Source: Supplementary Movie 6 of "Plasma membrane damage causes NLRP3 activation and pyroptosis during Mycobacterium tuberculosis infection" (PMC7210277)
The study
The authors infect human macrophages with Mycobacterium tuberculosis (Mtb) and use live imaging of single cells to study inflammasome activation, cell death and membrane damage.

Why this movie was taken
It is part of a test of how mitochondrial state relates to inflammasome activation. The cells are PMA-differentiated THP-1 human macrophages with gasdermin D (GSDMD, a pore-forming protein) knocked down by CRISPR; a companion movie shows cells without the knockdown. Green is ASC-mNeonGreen, an inflammasome adaptor protein that gathers into a compact speck when an inflammasome assembles. Red is TMRE, a dye that accumulates in mitochondria in proportion to their membrane potential. Blue is Mtb-BFP, the bacteria. Single-panel confocal time-lapse; the printed clock runs from 0.00 to 127.50 min over 171 frames (about 45 s apart). How the clock's zero relates to the time of infection is not stated. Scale bar 10 µm.

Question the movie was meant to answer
In an infected GSDMD-knockdown cell, how do the TMRE signal and the ASC distribution behave over time, and how do they relate to each other?

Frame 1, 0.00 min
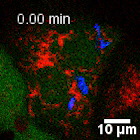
The infected macrophage is still energised and has not assembled an inflammasome: its mitochondria hold TMRE, so their inner membranes are polarised, and its ASC is faint and diffuse with no speck. The mitochondria crowd into a dense cluster on one side, with thinner strands around two rounded, TMRE-free areas. These areas are probably nuclei, since ASC in resting macrophages occupies nucleus and cytosol. Diffuse ASC runs on between them with only a shallow dip, so this is probably one binucleate cell, though two tightly apposed cells can't be excluded. Mtb lies in several clumps, two of them right beside polarised mitochondria, so contact with bacteria has not visibly depolarised them.

From other work, Mtb damages host membranes through its ESX-1 secretion system, and the resulting potassium efflux can activate NLRP3. NLRP3 then nucleates ASC into a single speck that activates caspase-1, which cleaves GSDMD. GSDMD pores permeabilise the plasma membrane and can injure mitochondria. With GSDMD knocked down, the movie can ask whether TMRE loss and speck formation still occur, and in which order.

Neighbours differ: one has much brighter diffuse ASC but little TMRE, another has TMRE but almost no ASC. Reporter expression probably varies between cells, and the low TMRE could mean depolarisation or mitochondria outside the focal plane.

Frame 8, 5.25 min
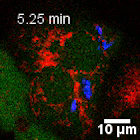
The macrophage stays energised and has not started inflammasome assembly: over these five minutes its mitochondria keep their TMRE, and ASC remains dim and diffuse with no speck. What changes is the arrangement. The mitochondria beside the two lower Mtb clumps go from a compact patch to a longer, narrower chain that skirts the lower presumed nucleus and extends toward the cell's far end. Transport along microtubules, or changes in mitochondrial shape, could do this within minutes; part may be mitochondria entering the focal plane. Continued remodelling with TMRE retained argues for live, respiring organelles, even next to bacteria.

The Mtb clumps shift by about 1–2 µm, and the largest turns slightly. The ASC-bright neighbour and the dense mitochondrial cluster shift by only about 0.5 µm, so field drift explains part of this but not the 2 µm made by the largest clump. Mtb has no flagella, so the host cytoplasm is probably moving that clump. The two presumed nuclei keep their spacing as mitochondria outline them, as expected for one binucleate cell.

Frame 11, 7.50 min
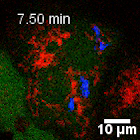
The macrophage holds its pre-inflammasome state: its mitochondria remain polarised, with TMRE strong in the dense cluster and along the chain beside the lower Mtb clumps, and ASC stays dim and diffuse without a speck. No TMRE loss sweeps through the cell. The mitochondrial network is still being rearranged. The strand between the two presumed nuclei grows fainter and more broken, a short strand appears on the far side of the largest Mtb clump, and the end of the chain breaks into a looser, looped arrangement. Fission, transport or small movements through the focal plane could each produce this, and patchy thinning alone doesn't show depolarisation, since adjacent mitochondria keep their dye.

The Mtb clumps move back by up to about 1 µm, the mitochondria by about 0.7 µm and the ASC-bright neighbour by about 0.4 µm, so drift accounts for part of the shift. What remains is a small back-and-forth movement inside the cell and no sustained transport: relative to the mitochondria beside them, the lower clumps hardly move.

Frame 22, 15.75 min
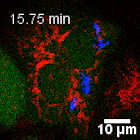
The macrophage keeps its mitochondria polarised and its ASC dim and diffuse, so eight more minutes beside Mtb bring neither TMRE loss nor a speck. Its mitochondria instead form more continuous threads. The compact part of the cluster flattens into a band capping the lower presumed nucleus and joins a strand down that nucleus's side, while another strand traces the upper nucleus toward the upper Mtb. Elongation, fusion or transport could produce this. Mitochondria also gather around the smallest Mtb clump, overlapping one edge while retaining TMRE, though overlap in one optical plane doesn't prove contact.

A neighbouring cell changes abruptly instead. The ASC-bright lobe below the macrophage holds steady to about 12.75 min and loses most of its diffuse ASC by 14.25 min, while the other ASC-bright neighbour, the Mtb and this macrophage's own ASC stay constant. A focal shift is therefore unlikely. That cell may have retracted, leaked, or gathered its ASC into a speck outside the field; none of these is visible. A small TMRE spot persists within the lower nuclear outline, probably a mitochondrion above, below or in a fold of the nucleus, so that area isn't strictly TMRE-free.

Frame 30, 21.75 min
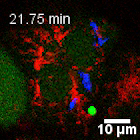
The infected macrophage has now assembled an inflammasome while its mitochondria are still polarised. ASC is still diffuse at 20.25 min, forms a compact speck about 2 µm across by 21.00 min and a larger one by 21.75 min, about 3 µm across, though saturation probably exaggerates its size. Dim ASC in the surrounding cytoplasm falls by nearly half as the speck grows, while both presumed nuclei keep most of theirs. This fits rapid recruitment of cytosolic ASC, with the nuclear pool barely drawn in yet, and argues against a finished speck drifting into focus.

In other systems, a nucleated seed polymerises ASC in an all-or-none way, explaining the long quiet phase and sudden switch. The speck sits beside the mitochondrial chain, several micrometres from the lower Mtb clumps, so the trigger is probably relayed through the cytosol rather than by assembly on a bacterium, although bacteria above or below this plane would be missed.

TMRE stays strong in the main cluster and beside the small clump, although strands around the lower nucleus become patchier. Cell-wide depolarisation therefore did not precede assembly here; a local loss remains possible.

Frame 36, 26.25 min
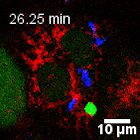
The inflammasome keeps recruiting ASC, now apparently drawing on the nuclear pool, while the mitochondria stay polarised. The single speck widens from about 3 to 5 µm, mostly in the first two minutes and then more slowly, though saturation still exaggerates its size. The last diffuse ASC around the upper Mtb clump disappears, and ASC in both presumed nuclei dims gradually. The neighbour's diffuse ASC stays bright, arguing against bleaching. ASC-mNeonGreen, near 50 kDa, probably leaves slowly through nuclear pores, which could explain why nuclear depletion lags behind cytosolic loss. Both nuclei dimming alongside one visible speck favours a single binucleate cell.

TMRE persists about five minutes after the speck appeared, including beside the speck and the smallest Mtb clump. The dense mitochondrial cluster opens into a looser network, so remodelling continues without clear cell-wide depolarisation. Assembly alone has therefore not collapsed membrane potential so far; whether caspase-1 is active isn't visible.

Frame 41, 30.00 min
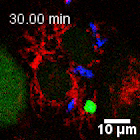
The macrophage stays alive and energised with a fully grown inflammasome: about nine minutes after the speck appeared, its mitochondria still hold TMRE, even next to the speck. The speck has stopped growing visibly, at about 5 µm, and ASC in both presumed nuclei is now only slightly above background. Assembly has probably slowed because little free ASC remains, though saturation could hide further packing.

Mitochondria around the lower nucleus resolve into longer threads, and a thin one appears beside the speck, so there is no sign of network-wide fragmentation or swelling. This fits protection by GSDMD loss, but one knockdown cell can't establish it.

The largest Mtb clump swings by roughly 40–50°, mostly between 27.75 and 29.25 min, then turns slightly back, while the other clumps and the speck barely move. Drift can't explain that, so host cytoskeletal forces probably turned it, which would mean the cytoplasm is still active. Whether those bacteria are in a phagosome or free in the cytosol isn't visible.

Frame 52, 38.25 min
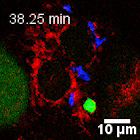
The macrophage stays energised about 17 minutes after assembling its inflammasome: its mitochondria retain TMRE as connected threads, including those right beside the speck. Threads around the lower nucleus join into a nearly continuous U, and the nuclear outline shows no obvious shrinkage or swelling. ASC in both presumed nuclei fades to near background while the speck stays about 5 µm wide. The last free ASC has therefore probably been recruited, adding too little to enlarge the speck visibly.

The cytoplasm still seems to be moving its contents. The smallest Mtb clump turns upright and slides about 2 µm along the mitochondrial chain, while the speck barely moves; the topmost clump moves about 2 µm toward the cell. Their independent motion rules out simple drift and fits cytoskeletal forces, which need ATP.

The contrast with an infected cell that still has GSDMD is now clear: in the companion movie, mitochondria lose their TMRE within about 5 minutes of the speck appearing. Polarisation lasting more than three times as long here is consistent with protection by GSDMD loss, although this compares one cell with another.

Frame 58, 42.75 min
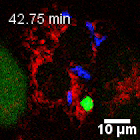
The macrophage keeps its mitochondria polarised about 21–22 minutes after assembling its inflammasome, but parts of the network are less continuous. The near-complete U around the lower nucleus thins and breaks along its base, and the thin strands trailing beyond the nucleus and the speck shorten or fade. In the dense cluster, threads and loops give way to shorter pieces. Early fission could do this, as could mitochondria leaving the focal plane. The surviving pieces stay bright and the cell's total TMRE is unchanged, so this isn't cell-wide depolarisation. Meanwhile the mitochondria alongside the smallest Mtb clump and the speck draw into a thicker bundle, suggesting redistribution rather than dye loss.

The speck stays about 5 µm wide, with no second speck and no visible recovery of free ASC. It shifts about 1 µm together with the smallest clump, while the largest and branched upper clumps and the ASC-bright neighbour hardly move. Drift therefore doesn't explain the shift; the cytoplasm around the speck is probably being carried as a unit. The topmost Mtb clump approaches the cell by a further 2 µm, probably carried by host activity, though its host isn't identifiable.

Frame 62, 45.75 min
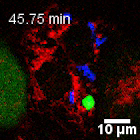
The macrophage keeps its mitochondria polarised about 25 minutes after assembling its inflammasome, while the network shifts its mass instead of losing TMRE throughout. The base of the U around the lower nucleus is nearly continuous again at 43.50 min, then breaks up. From 44.25 min the side strand also thins, as mitochondria above it gather into a thick, bright patch and others remain as a wedge below. Fine threads reappear beyond the speck. This reversibility weakens my earlier suggestion of early fission and favours transport, shape change or movement through focus. Beside the upper Mtb, however, the strand becomes separate, rounded, still-bright spots, which could be local fission.

The largest Mtb clump moves about 2 µm away from the mitochondrial bundle and tilts more steeply, while the speck and other clumps shift by 1 µm or less. Some of this is drift, but the excess suggests the cytoplasm is still moving its contents. The speck stays about 5 µm wide, with no visible return of free ASC.

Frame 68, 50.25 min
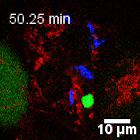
The macrophage now appears to be losing mitochondrial membrane potential, about 28 minutes after assembling its inflammasome. Until 48.00 min its mitochondria keep strong TMRE and even rejoin into a strand along the lower nucleus. From 48.75 min TMRE dims, and by 50.25 min it is weaker in the dense cluster, beside the smallest Mtb clump and near the speck, leaving patchy pieces and a thin thread. The right-hand neighbour keeps its TMRE and the Mtb clumps remain sharp, so bleaching or a large focal shift is unlikely, though a small one could contribute. The loss is partial and may be reversible.

TMRE uptake also depends on plasma-membrane potential, so ion leakage there could lower it too. In other GSDMD-deficient cells, caspase-1 can damage mitochondria through Bid; that, residual GSDMD or Mtb membrane damage could act here. The speck stays about 5 µm wide. If the decline continues, GSDMD knockdown has not fully protected these mitochondria.

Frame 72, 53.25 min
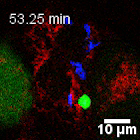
The macrophage's mitochondria are still losing TMRE, but more slowly, about 32 minutes after inflammasome assembly. The signal holds at about two-thirds of its starting level until 52.50 min and slips to about 60% by 53.25 min, while thread-like mitochondria persist in the dense cluster and in the chain between the smallest Mtb clump and the speck. The chain draws into a narrower, more continuous strand, while strands around the lower nucleus stay faint. Partial depolarisation, a small focal change or redistribution all remain possible, but enough membrane potential survives to hold dye, so this isn't an outright collapse.

The macrophage may also be narrowing. The ASC-bright neighbour's edge advances about 1.5 µm toward it while the other neighbour's TMRE-rich region moves about 2 µm inward from the opposite side, so drift alone cannot explain both. The largest and upper Mtb clumps move 2 µm or so inward, and the speck follows by about 1 µm. Squeezing by the neighbours or contraction of the host could do this; its membrane isn't labelled. The speck stays about 5 µm wide.

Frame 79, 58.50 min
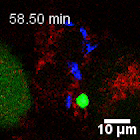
About 37 minutes after inflammasome assembly, the macrophage has lost roughly half of its original mitochondrial TMRE. The fall continues gradually: its mitochondria still form TMRE-filled strands at 54.75 min, and from then to 57 min those beside the upper nucleus dim. By 58.50 min the dense cluster is faint and broken while the chain between the largest Mtb clump and the speck is reduced to short pieces. The TMRE-rich neighbour keeps its dye, arguing against bleaching. The loss therefore has a fast first part and a slow second part. Declining respiration, inner-membrane leakage or falling plasma-membrane potential could each cause it, and focus may contribute.

The cell also seems to be contracting: the dense cluster and upper Mtb clumps approach each other from opposite sides of the upper nucleus by roughly 1–2 µm each, and the ASC-bright neighbour's edge recedes slightly, which weakens my squeezing explanation. In other GSDMD-deficient macrophages, mitochondrial potential falls as early as 30 minutes after inflammasome activation, and dying cells shrink in a Bid-dependent way (PMC7190276). The same route may operate here, but no caspase or Bid reporter shows it. The speck remains about 5 µm wide, without visible release of free ASC.

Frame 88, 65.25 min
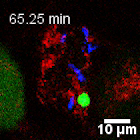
The macrophage has regained TMRE about 44 minutes after assembling its inflammasome, so its mitochondria can still hold a membrane potential and the earlier loss was reversible. TMRE barely rises from 60.00 min and strengthens most from 63.00 to 65.25 min, to about 70% of its starting level: the dense cluster brightens, a strand re-forms between the upper and largest Mtb clumps, and pieces again outline the lower nucleus. Renewed respiration or recovered plasma-membrane potential could explain it, but so could focus, because the TMRE-rich neighbour dims meanwhile and the largest Mtb clump appears thinner and more tilted.

The cell completes a contraction first. By about 61.50 min its mitochondria occupy a width of about 20 µm, against 26 µm before the first dip, and a gap of roughly 6 µm separates them from the retreating ASC-bright neighbour, so the neighbours aren't squeezing it. The topmost Mtb clump moves about 6 µm, over half of it by 60.00 min, and settles against the TMRE-rich cluster, overlapping it. Drift is too small to explain this, so host transport or the contraction probably carried it, although overlap cannot show whether it is inside the cell. The speck stays about 5 µm wide, with no visible return of free ASC.

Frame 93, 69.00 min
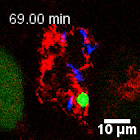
The macrophage is recharging its mitochondria, or at least loading them with more TMRE, about 48 minutes after assembling its inflammasome. TMRE rises steadily from 65.25 to 69.00 min in every part of the network together: the dense cluster, the strand linking the upper and largest Mtb clumps, the outline of the lower nucleus and the mitochondria around the speck. It now exceeds the level at the start of the movie, by about 30% across the cell. The Mtb clumps keep nearly the same shapes and positions, and the TMRE-rich neighbour doesn't brighten likewise, so focus now looks a weaker explanation than I suggested at 65.25 min. The cell's width doesn't change during the rise either, so sideways crowding of mitochondria cannot explain it, although rounding up in depth could add some signal.

Such a cell-wide rise suggests a shared cause, probably renewed respiration, reduced proton use by ATP synthase, or a more negative plasma membrane drawing in more dye. If TMRE had been concentrated enough to self-quench, mild depolarisation could also brighten it, but the loading dose isn't given.

The speck stays near 5 µm, without visible return of diffuse ASC. Its persistence therefore doesn't prevent mitochondria from retaining potential.

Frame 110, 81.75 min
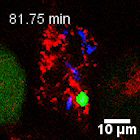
The macrophage's mitochondrial TMRE climbs a little further, to nearly one and a half times its starting level, and holds there from about 72 to 76 min before falling, about an hour after inflammasome assembly. The strand between the upper and largest Mtb clumps thins first, by 77.25–79.50 min. The dense cluster then breaks into dimmer patches, mostly between 79.50 and 81.75 min, while the lower nucleus's outline becomes scattered spots. By 81.75 min the total is back near its starting level, so the overshoot at 69.00 min was temporary.

Mitochondria between the largest clump and the speck keep more dye, so neither neighbour marks where loss is greatest. Mtb positions barely change and the TMRE-rich neighbour retains most of its signal, making bleaching or a large focal shift unlikely, although the largest and topmost clumps dim while the others don't. Falling respiration, inner-membrane leakage or plasma-membrane depolarisation could drive this. The spots may reflect fission, or only the best-polarised stretches remaining visible.

The speck remains about 5 µm wide without visible ASC release. Because earlier dips reversed, this isn't yet terminal collapse.

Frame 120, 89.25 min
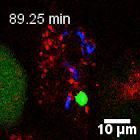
The macrophage is now losing most of the mitochondrial potential it had regained, about 68 minutes after assembling its inflammasome. TMRE falls gradually over these seven minutes, from about its starting level to some 60% of it: mitochondria outlining the lower nucleus have mostly faded by 85.50 min, and the dense cluster thins into separate spots. The better-preserved bundle between the largest Mtb clump and the speck shrinks to short remnants by 89.25 min. In total TMRE this is still above the low at 58.50 min, but the network then was dim and continuous, whereas it is now broken into bright, isolated spots. The Mtb clumps stay almost still, and the TMRE-rich neighbour keeps its signal, so bleaching or defocus is unlikely.

The loss is uneven. A falling plasma-membrane potential alone should dim all the mitochondria together, so individual mitochondria are probably failing at different times, although weaker ones may simply fall below detection first. The remaining spots still hold some potential, so collapse isn't complete.

The speck stays about 5 µm wide with no return of free ASC. Depolarisation therefore comes long after assembly, despite GSDMD knockdown; that order doesn't prove the inflammasome causes it.

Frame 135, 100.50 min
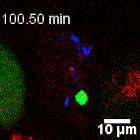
The macrophage's mitochondria now lose nearly all their remaining membrane potential, about 76–78 minutes after inflammasome assembly. They first hold steady as TMRE-positive spots through 94.50 min and dim by 96.75 min. By 99.00 min almost every spot has gone, including those beside the speck, leaving a faint haze that may be dye released into the cytosol. One spot on the largest Mtb clump persists, perhaps a surviving mitochondrion or residual dye.

The gradual, uneven decline has thus ended in a near-synchronous collapse. That suggests a shared final step, probably plasma-membrane failure or widespread inner-membrane permeabilisation; GSDMD-independent lysis is possible, but no marker shows it. Neighbours keep their TMRE, so bleaching is unlikely. The largest and topmost Mtb clumps also dim, and the upper Mtb moves about 2 µm inward, suggesting that the cell changes shape or partly leaves focus; its sharp upper Mtb and unchanged speck make focus alone unlikely.

The ASC speck stays about 5 µm wide, so the assembled inflammasome persists through mitochondrial collapse.

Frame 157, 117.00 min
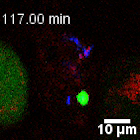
The macrophage's mitochondria don't recover: through 96 minutes after inflammasome assembly, no network regains TMRE, only a faint cellular haze remains, and unlike the earlier dips this loss has lasted over 16 minutes. That supports a terminal collapse, though without a viability marker I can't say whether the plasma membrane has failed.

TMRE instead appears on bacteria. A spot lights up on the branched upper Mtb between 101.25 and 103.50 min, and a fainter one beside it at the same time, which then brightens steadily to match it, while the spot on the largest clump spreads and weakens. The smallest clump stays TMRE-free, so BFP bleed-through is unlikely. Live Mtb maintains its own membrane potential and could concentrate dye freed from host mitochondria; dye binding to damaged bacteria or adjacent remnants is also possible. My earlier idea of a surviving mitochondrion on the largest clump is therefore less secure.

The speck stays about 5 µm wide, shifting only about 0.5 µm with the smallest clump, probably through drift. The inflammasome thus outlasts host mitochondrial potential.

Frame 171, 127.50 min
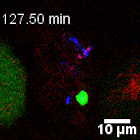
The macrophage has settled into an inactive end state: about 28 minutes after the final collapse its mitochondria have not regained TMRE, leaving only faint haze, which strengthens the case for irreversible depolarisation. The Mtb clumps and speck now barely move relative to one another, unlike the earlier turning and sliding, as expected if ATP-dependent cytoplasmic motion has stopped. Cell death is likely but unproven without a viability marker. The TMRE-rich neighbour keeps its signal and still reshapes its edge, so conditions in the dish haven't failed.

TMRE persists on the branched upper Mtb, and the spot beside it keeps brightening steadily, by about a third since 117 min, while the spot on the largest clump fades. Continuing uptake by polarised bacteria would fit, but dye binding to adjacent debris remains possible.

The speck stays about 5 µm wide 106 minutes after it appeared. In this cell, then, ASC assembly was rapid and lasting; TMRE survived it, fluctuated, and collapsed some 78 minutes later. That order rules out cell-wide depolarisation as the trigger, without showing that the inflammasome caused the collapse.

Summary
An infected macrophage can sense Mtb damage by polymerising ASC into one speck, which in other work activates caspase-1; GSDMD pores then normally drive lysis. Here GSDMD is knocked down. For about 20 min the cell kept polarised, remodelling mitochondria beside Mtb, and diffuse ASC. Between 20.25 and 21.00 min a speck formed, reaching about 4.5–5 µm (probably exaggerated by saturation) by 26.25 min. Cytosolic ASC fell with a half-time of about 1 min and ASC in both nuclei with one of about 6 min, reaching near background by 38.25 min.

Mitochondria held TMRE for about 27 min after assembly, dropped to two-thirds of the starting level by 50.25 min and to half by 58.50 min, while the cell contracted. TMRE then recovered, mostly after 63 min, and overshot to nearly 1.5 times the starting level at 72–76 min. It fell again from about 77 min, unevenly, and almost all was gone by 99.00 min, without recovery by 127.50 min. The speck persisted. Late loss of internal movement suggests death, but plasma-membrane integrity wasn't labelled.

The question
The movie answers the question clearly for the order of events in this cell, and only partly for how they are linked. ASC assembled while mitochondria were polarised (19.50–26.25 min), so cell-wide depolarisation was not the trigger; a local or slight loss could be missed. TMRE then dipped (50.25, 58.50 min), overshot (72–76 min) and collapsed about 78 min after the speck appeared (96.75–99.00 min), with no visible change in the speck. Assembly therefore did not cause immediate mitochondrial collapse. In the companion movie of an infected cell that still has GSDMD, TMRE also outlasted speck formation but was gone about 5 min later. The pair treated with LPS and nigericin differs in the same way: loss within about 2 min with GSDMD, none for 12 min after the speck with the knockdown. This fits GSDMD driving the fast loss. What drives the late one isn't shown: caspase-1 acting through Bid depolarises mitochondria and shrinks GSDMD-deficient macrophages in other work (PMC7190276), but Mtb damage or residual GSDMD could also act. Many cells, including infected knockdown cells without specks, are needed.

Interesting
The mitochondria brightened before failing. The labelled cell contents narrowed from about 30 µm (26.25 min) to about 22 µm by 61.50 min, and TMRE rose nearly threefold only after that, at constant width. Sideways crowding therefore doesn't explain it; hyperpolarisation of mitochondria or plasma membrane, dye unquenching, or rounding in depth could. I am confident of the rise, not of its cause. A potential-independent mitochondrial marker, a plasma-membrane voltage dye and z-stacks would separate these.

TMRE appeared on or beside some Mtb after host collapse (from 103.50 min, still increasing in one spot at the end). Live bacteria may be capturing released dye through their own potential. This is moderately plausible; binding to debris is the alternative, and the bacteria left in the companion cell showed no such loading. Adding CCCP, or repeating with killed Mtb, would test it.

The speck formed several micrometres from Mtb visible in this plane, and nuclear ASC drained after the cytosolic pool. This suggests a relayed signal and nuclear export as a slow step. The lag is secure, and the knockdown cell given LPS and nigericin shows it too; the mechanism is a guess. Imaging with a membrane-damage reporter such as galectin-3, and photobleaching nuclear ASC, would test each part.

